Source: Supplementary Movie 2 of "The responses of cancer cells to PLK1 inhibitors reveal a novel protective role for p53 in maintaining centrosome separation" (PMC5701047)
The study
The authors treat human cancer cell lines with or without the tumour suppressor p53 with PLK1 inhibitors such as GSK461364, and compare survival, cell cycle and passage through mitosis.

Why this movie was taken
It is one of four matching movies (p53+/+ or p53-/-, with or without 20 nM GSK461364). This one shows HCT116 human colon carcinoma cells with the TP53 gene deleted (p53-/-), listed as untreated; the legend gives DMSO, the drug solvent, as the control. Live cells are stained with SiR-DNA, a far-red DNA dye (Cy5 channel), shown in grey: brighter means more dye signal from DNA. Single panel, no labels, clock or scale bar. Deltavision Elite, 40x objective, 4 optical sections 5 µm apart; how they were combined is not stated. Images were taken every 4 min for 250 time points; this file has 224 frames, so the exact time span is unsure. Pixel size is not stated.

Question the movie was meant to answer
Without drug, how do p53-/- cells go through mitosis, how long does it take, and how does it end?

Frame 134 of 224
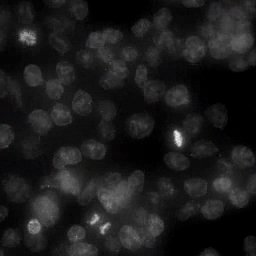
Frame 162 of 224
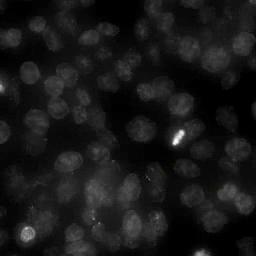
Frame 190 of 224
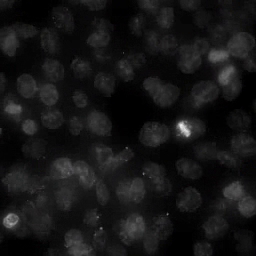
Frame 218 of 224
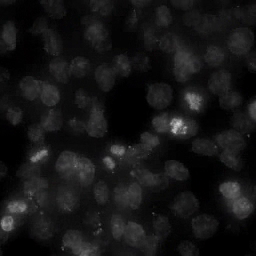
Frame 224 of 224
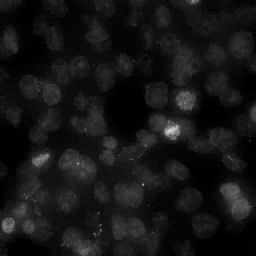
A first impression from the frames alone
Late slowing seems to lie mainly between plate formation and anaphase. Seen: early cells commonly form a plate about 3 frames after granular chromatin and split about 3 frames later (for example 3/6/9, 56/59/62). Several late cells still align in about 2-5 frames but then wait: condensed 135, plate 140, split 151; 193, 198, 205; and condensed 198, plate about 200, unsplit at 224. The giant cell does the same (109, 114, 123). Inference: congression is nearly normal, while checkpoint silencing, final bi-orientation or APC/C activation is slow. That is more specific than a general slowing, and could reflect dye, light, medium or crowding effects. The right-hand delayed cell may differ, because its clear plate came late.

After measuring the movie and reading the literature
Control cells divide more slowly late in filming
In one film of drug-free cancer cells lacking p53, all seven cells that began dividing after frame 130 and finished took longer than is usual early on, both in lining up and in separating their chromosomes, while one matching film of cells with p53 showed no such change; the cause is untested.

Mitosis does slow late in this one field, but not mainly between plate and anaphase, as the first reader proposed, and its cause cannot be tested here. There is one field per genotype and no dye or light control, and my scoring was not blind.

I cut every-frame strips for mitoses in the p53-null DMSO movie and scored condensed chromatin, plate and separation. Fourteen early cells took a median of 6 frames, about 24 min. Eleven late cells that divided took 11, and three more were unsplit at the end. The change comes after about frame 130, a cut I chose after seeing the data: all 7 completers after it took 8 frames or more, against 1 of 14 early cells. Of five cells starting at 111-127, three were normal.

After frame 130 both stages lengthen. Start-to-plate took 5 frames or more in 6 of 7 completers (1 of 14 early); plate-to-anaphase exceeded 5 in 4 of 7 (0 of 14). In the reader's favour, metaphase adds more time on average, and in six ordinary side-on late cells only metaphase is significantly longer (p=0.046 vs 0.23). Against the reader, over all late completers metaphase alone is not significant (p=0.11) while alignment is (p=0.006), and the two excesses cannot be separated (bootstrap 1.6 frames, 95% -1.2 to 5.3). Rolling plates and one-frame scoring errors weaken the stage split, not the totals. Two quoted timings were off: the '3/6/9' cell splits at 7, and the '198' cell trails chromosomes until about 206.

In the p53-positive DMSO movie, 37 mitoses stay at a median of 6-7 frames throughout, though two early ones were long. Early p53-null cells match them. So neither p53 loss alone nor a uniform effect of dye and light fits; an interaction, or something particular to this well, is needed. I favour filming stress to which these cells are more sensitive, at only 40%, with a well difference at 33%. SiR-DNA was used at 100 nM, and is known to cause damage and light-dependent mitotic defects, but its closest study reports normal alignment. Checkpoint or APC/C activity cannot be judged from DNA alone.

One cell held a plate from about 134 to 173, shed loose chromosomes and stayed unsplit to 224, like known scattering after metaphase arrest.

The paper pools 22 untreated cells per line (54 vs 48 min, p=0.104) and says all divided normally; this movie contains a clear exception. The value is cautionary: baselines in long SiR-DNA films should be checked against filming time, with several fields per genotype.

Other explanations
1. A difference of this well or field unrelated to p53 (crowding, medium, focus, trace drug in an 8-well slide), about 33%. FOR: one field per condition; the island fills in over time. AGAINST: Movie 1 is also dense yet flat. Not testable here.
2. More large, probably polyploid cells among late entrants, about 10%. FOR: two late cells have long plates (26 and 23 px against 17-20 in ordinary cells) and totals of 12 and 9. AGAINST: the slow 135, 193 and 204 cells have ordinary plate length (17-20.5 px).
3. The reader's reading, near-normal alignment with slow checkpoint silencing or APC/C activation, about 8%. FOR: mean excess of completed cells is larger after the plate (+3.5 vs +1.8 frames); in six ordinary, side-on late cells the metaphase shift is p=0.046 and the alignment shift p=0.23. The 204 cell fits it (2 then 9). AGAINST: alignment took 5 frames or more in 6 of 7 completers after frame 130. The two excesses are not resolved (bootstrap difference 1.6 frames, 95% -1.2 to 5.3). Much of the metaphase excess comes from the 135 and 191 cells, and the 191 plate time is uncertain. No checkpoint or spindle marker, so the mechanism is untested.
4. p53 loss alone lengthening mitosis, about 4%. AGAINST: early p53-/- equals early p53+/+ (14 and 23 cells, medians 6 and 6, p=0.39).
5. Scoring error from rolling plates: affects the stage split. Jittering scores by 1 frame leaves both mean excesses positive, but p falls below 0.05 in only 58% (alignment) and 33% (metaphase) of runs.

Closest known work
Nearest opened: PMC10509460 (passages). SiR-DNA plus light gives dose-, time- and light-dependent chromatin bridges; 100 nM for 30 min already has effects. Same dye and dose range. Differs: bridges rather than delay, other cell lines, early mitosis reported normal.
PMC5962532 (passages opened): SiR-Hoechst causes damage responses, G2 arrest and fewer mitotic entries at 0.25-1 µM; cites the source paper as reference 29. Differs: effect before mitosis, higher dose.
PMC10620154 (abstract only, not opened): high light prolongs mitosis and delays alignment; the nearest phenotype. Differs: controlled light.
PMC3149067 (passages opened): chromosomes scatter after prolonged metaphase arrest, like the one right-hand cell. Differs: arrest there was imposed.
PMC5701047 (source, opened): pooled whole-mitosis durations.
What is left as new: only the timed, two-stage lengthening in one p53-/- field against a flat p53+/+ field.

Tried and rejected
First automated detection run gave no output. The rerun mixed interphase nuclei with mitoses, so it only guided where to look. The automatic bar test misses en-face rings (24-30 and 173-181 cells), so it could not replace scoring by eye. Repeated frames as the cause: rejected. Left out: a Movie 2 cell already condensed at frame 1, the edge cell starting about 156 (split about 167, so about 11 frames and also slow), and a Movie 1 cell with a long plate from about frame 12 to at least 27 that leaves the field. That last cell, and the kept Movie 1 multipolar cell (16 frames), are early long mitoses and so go against 'early is always fast'. In Movie 1 some separated late masses appear to come back together; this was not measured. Not run, tool calls used up: blind rescoring, staging of Movies 3 and 4.

